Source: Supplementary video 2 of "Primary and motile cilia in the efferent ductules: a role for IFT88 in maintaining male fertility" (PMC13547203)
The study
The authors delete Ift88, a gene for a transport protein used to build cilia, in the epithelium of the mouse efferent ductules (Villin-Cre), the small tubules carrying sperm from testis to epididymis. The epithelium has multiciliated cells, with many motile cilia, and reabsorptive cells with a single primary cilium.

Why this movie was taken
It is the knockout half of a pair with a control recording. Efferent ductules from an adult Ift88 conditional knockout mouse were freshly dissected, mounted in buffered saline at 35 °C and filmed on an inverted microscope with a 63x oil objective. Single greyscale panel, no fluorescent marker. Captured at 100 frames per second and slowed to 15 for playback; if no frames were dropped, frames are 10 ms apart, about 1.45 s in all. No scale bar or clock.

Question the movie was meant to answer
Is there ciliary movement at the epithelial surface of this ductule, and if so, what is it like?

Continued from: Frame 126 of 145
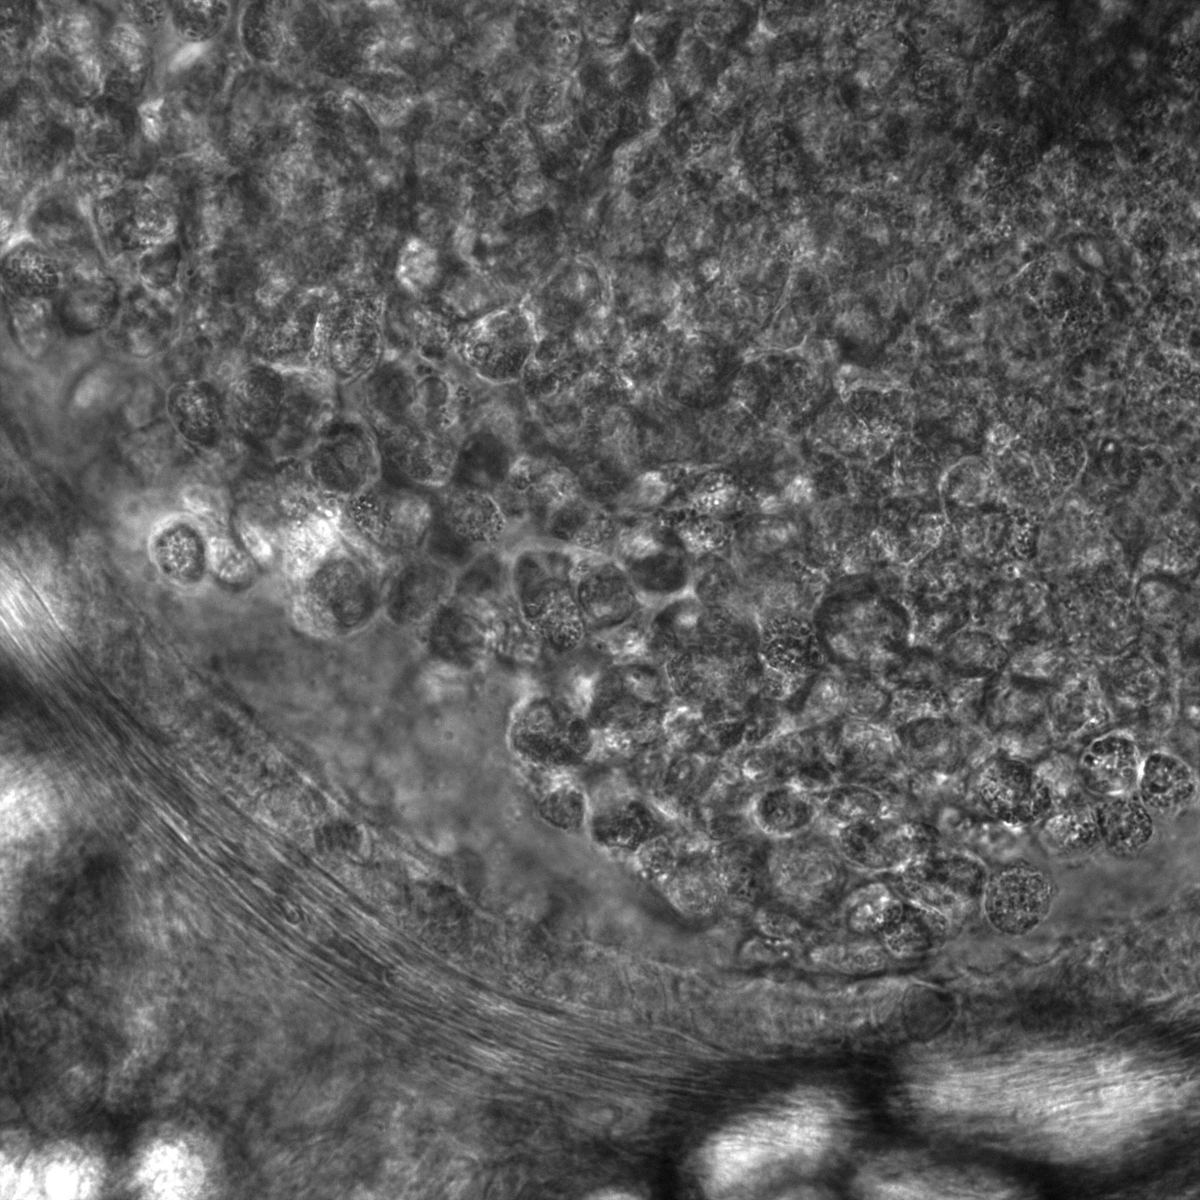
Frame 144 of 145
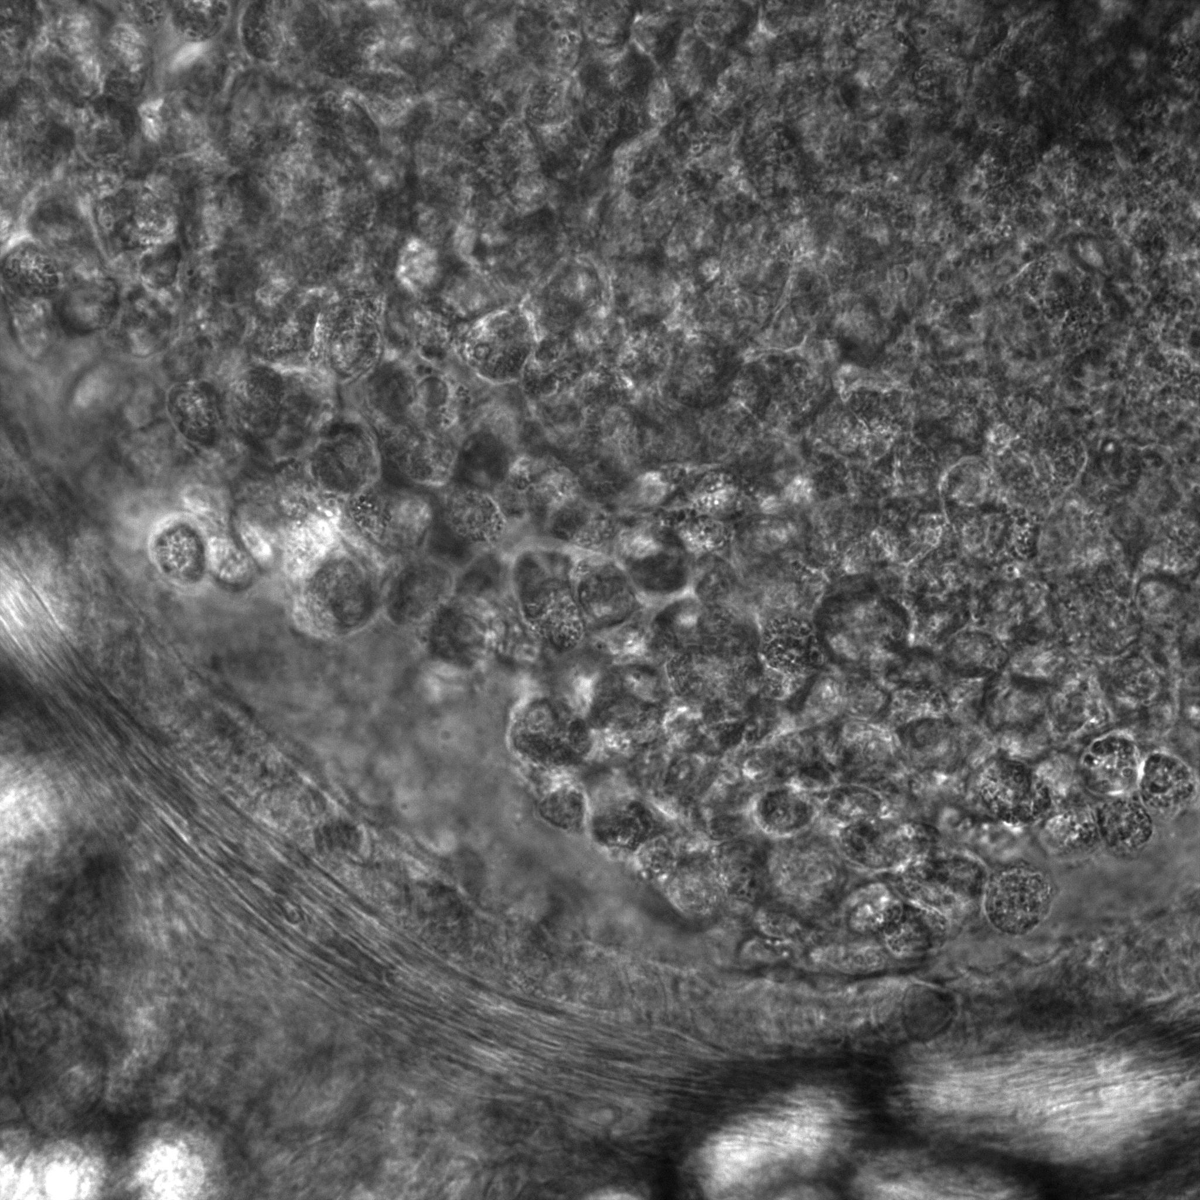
The epithelium ends the recording as it began. Over these last 180 ms no ciliary fringe sweeps along its visible apical edge, and the packed luminal cells keep their neighbours, so nothing is visibly transporting them.

The striped body has not beaten at any point in about 1.4 s. A rhythmic sideways movement of only a few percent of its band spacing would have stood out, and none did. It is therefore a still structure, perhaps an immotile bundle of cilia, perhaps an inclusion. What moves is in the lumen: particles in the cleft wander independently, and one granular cell at the cleft edge has crept by about two percent of its width since the start.

The movie thus shows a lining with no detectable ciliary beating in this plane and fluid with no detectable current. That is what IFT88 loss should produce if multiciliated cells cannot build working cilia. Cilia outside this focal plane could be missed, and whether poor ciliary stirring caused the luminal crowding cannot be judged here.

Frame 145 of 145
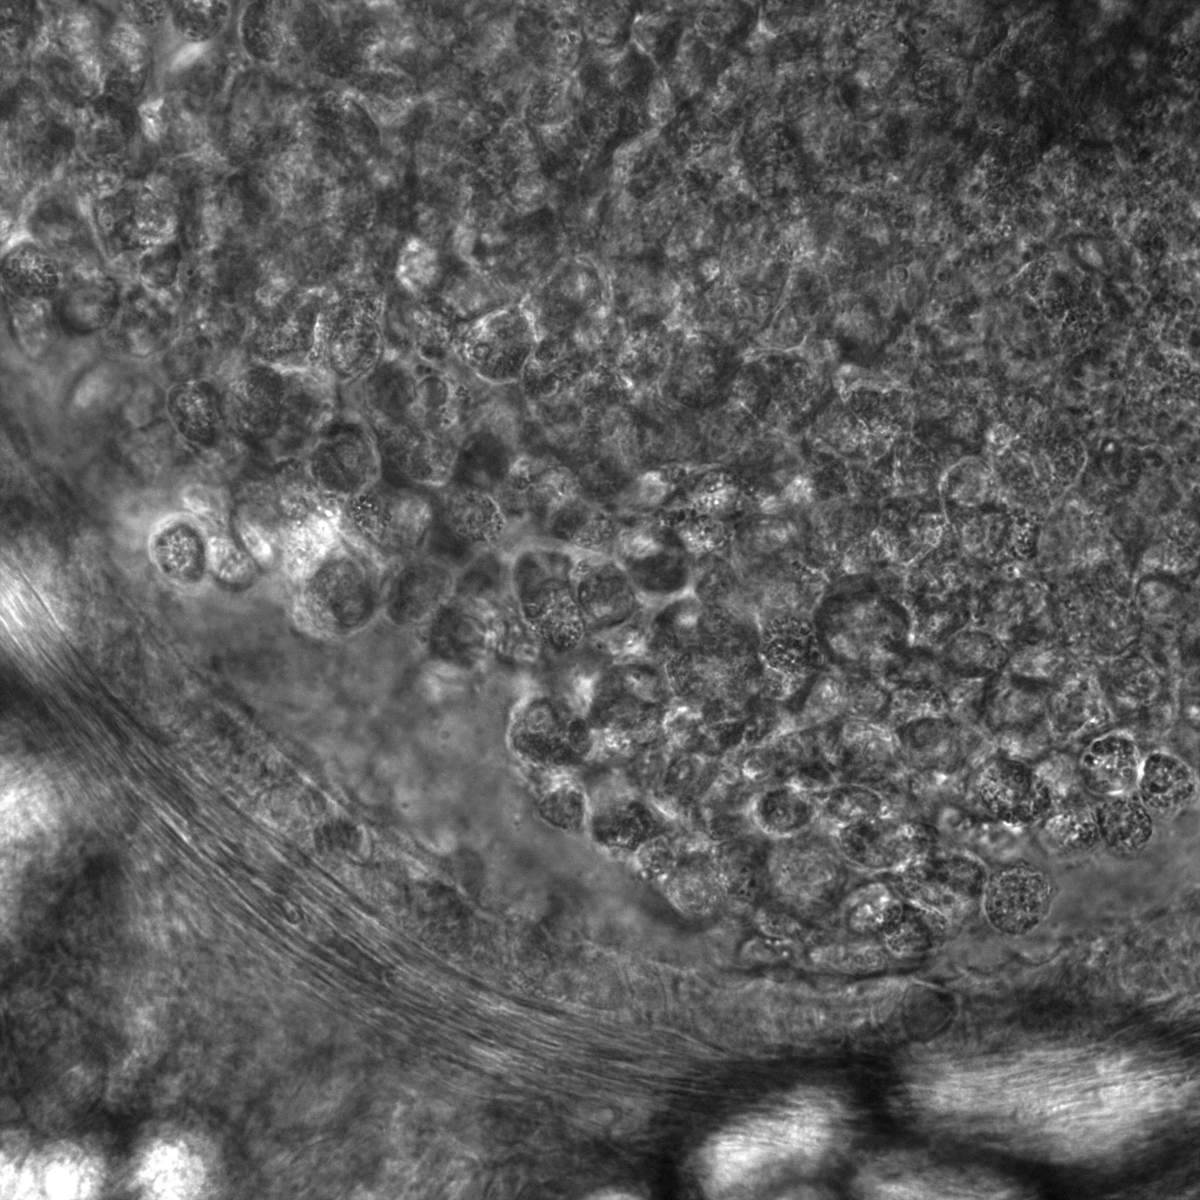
The epithelium did not visibly change state in this last 10 ms, only a twentieth to a fifth of a ciliary beat at control rates. Its apical edge shows no sweeping cilia, the striped body and its rim hold still, and the packed luminal cells stay in place. The step is too short to add anything by itself; the case for a non-beating lining rests on the whole recording.

This recording's assignment to the knockout is now better supported. The study describes only one pair of live recordings, and the other one beats along both walls. The stillness seen here helped to make that match, however, so it cannot also prove the mechanism, and one field of one ductule cannot show how general it is. Comparing several ductules and staining cilia would show whether the multiciliated cells lack cilia or hold immotile ones.

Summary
In efferent ductules, reabsorptive cells concentrate the fluid from the testis, multiciliated cells stir it, and wall muscle helps to push sperm onward (PMC8834061). IFT88 carries building material into growing cilia, so epithelium lacking it should form few or stunted ones. In this ductule, a thin epithelium inside a fibrous, probably muscular wall faces a lumen crowded with rounded, granular cells.

Throughout the recording (0 to about 1.44 s), no ciliary beating was detectable along the visible epithelial surface. In the control recording, tufts beat about 5 to 18 times a second, so this time would hold about 7 to 26 beats. One striped body within the epithelium, which might have been a ciliary tuft, stayed as still as the tissue around it. Small particles in the cleft fluid wandered at random by up to about their own width, with no shared direction, so the fluid was mobile but not driven. The luminal cells kept their neighbours, apart from one loosely attached cell that crept very slightly, so no transport was visible. Muscle contractions over seconds would be missed.

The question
For this focal plane, the answer is no: the epithelial surface shows no detectable ciliary movement. Comparing frames 1, 20, 67, 108 and 145 shows the same quiet edge, no part of the epithelium carries a rhythm in the range of ciliary beating, and a beat-like shift of the striped body of only a few percent of its band spacing would have been seen. The control recording, examined in the same way, shows many rhythmically beating tufts along both walls. The only movement here is slow and irregular, in the cleft particles and a loose luminal cell. The contrast fits loss of working motile cilia after Ift88 deletion. It cannot tell absent cilia from immotile ones, it would miss cilia outside the focal plane, and the knockout label is inferred from file order and appearance.

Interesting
1. Rounded, granular cells crowd the lumen, and no sperm tails stand out. They could be shed germ cells, immune cells or detached epithelium, perhaps retained by poor clearance or displaced by dissection. In mice lacking another transport protein, IFT140, in motile-ciliated cells, the efferent ductules were dilated and held more sperm, and round spermatids lay further down in the epididymis (PMC12065702). I am fairly sure of the crowding, unsure of its cause. Staining intact, fixed ductules for germ-cell, macrophage and epithelial markers, with controls, would separate these.

2. The epithelium is only about a third as thick as in the control recording, if both have the same scale, and the opposite wall is out of view. A lining stretched by dilation would look like this, and loss of efferent-ductule cilia dilates the ductules in other mouse mutants (PMC8182409). My confidence is moderate in the difference and low in the cause, since the level of the ductule and the plane of view also matter. Measuring epithelial height and lumen width in matched sections would test it.

3. The striped body seems enclosed by a pale rim within the epithelium and does not move. It could hold immotile cilia in a pocket, or be an inclusion unrelated to cilia. My confidence in its stillness is high, in its identity low. Acetylated tubulin staining and electron microscopy would identify it.

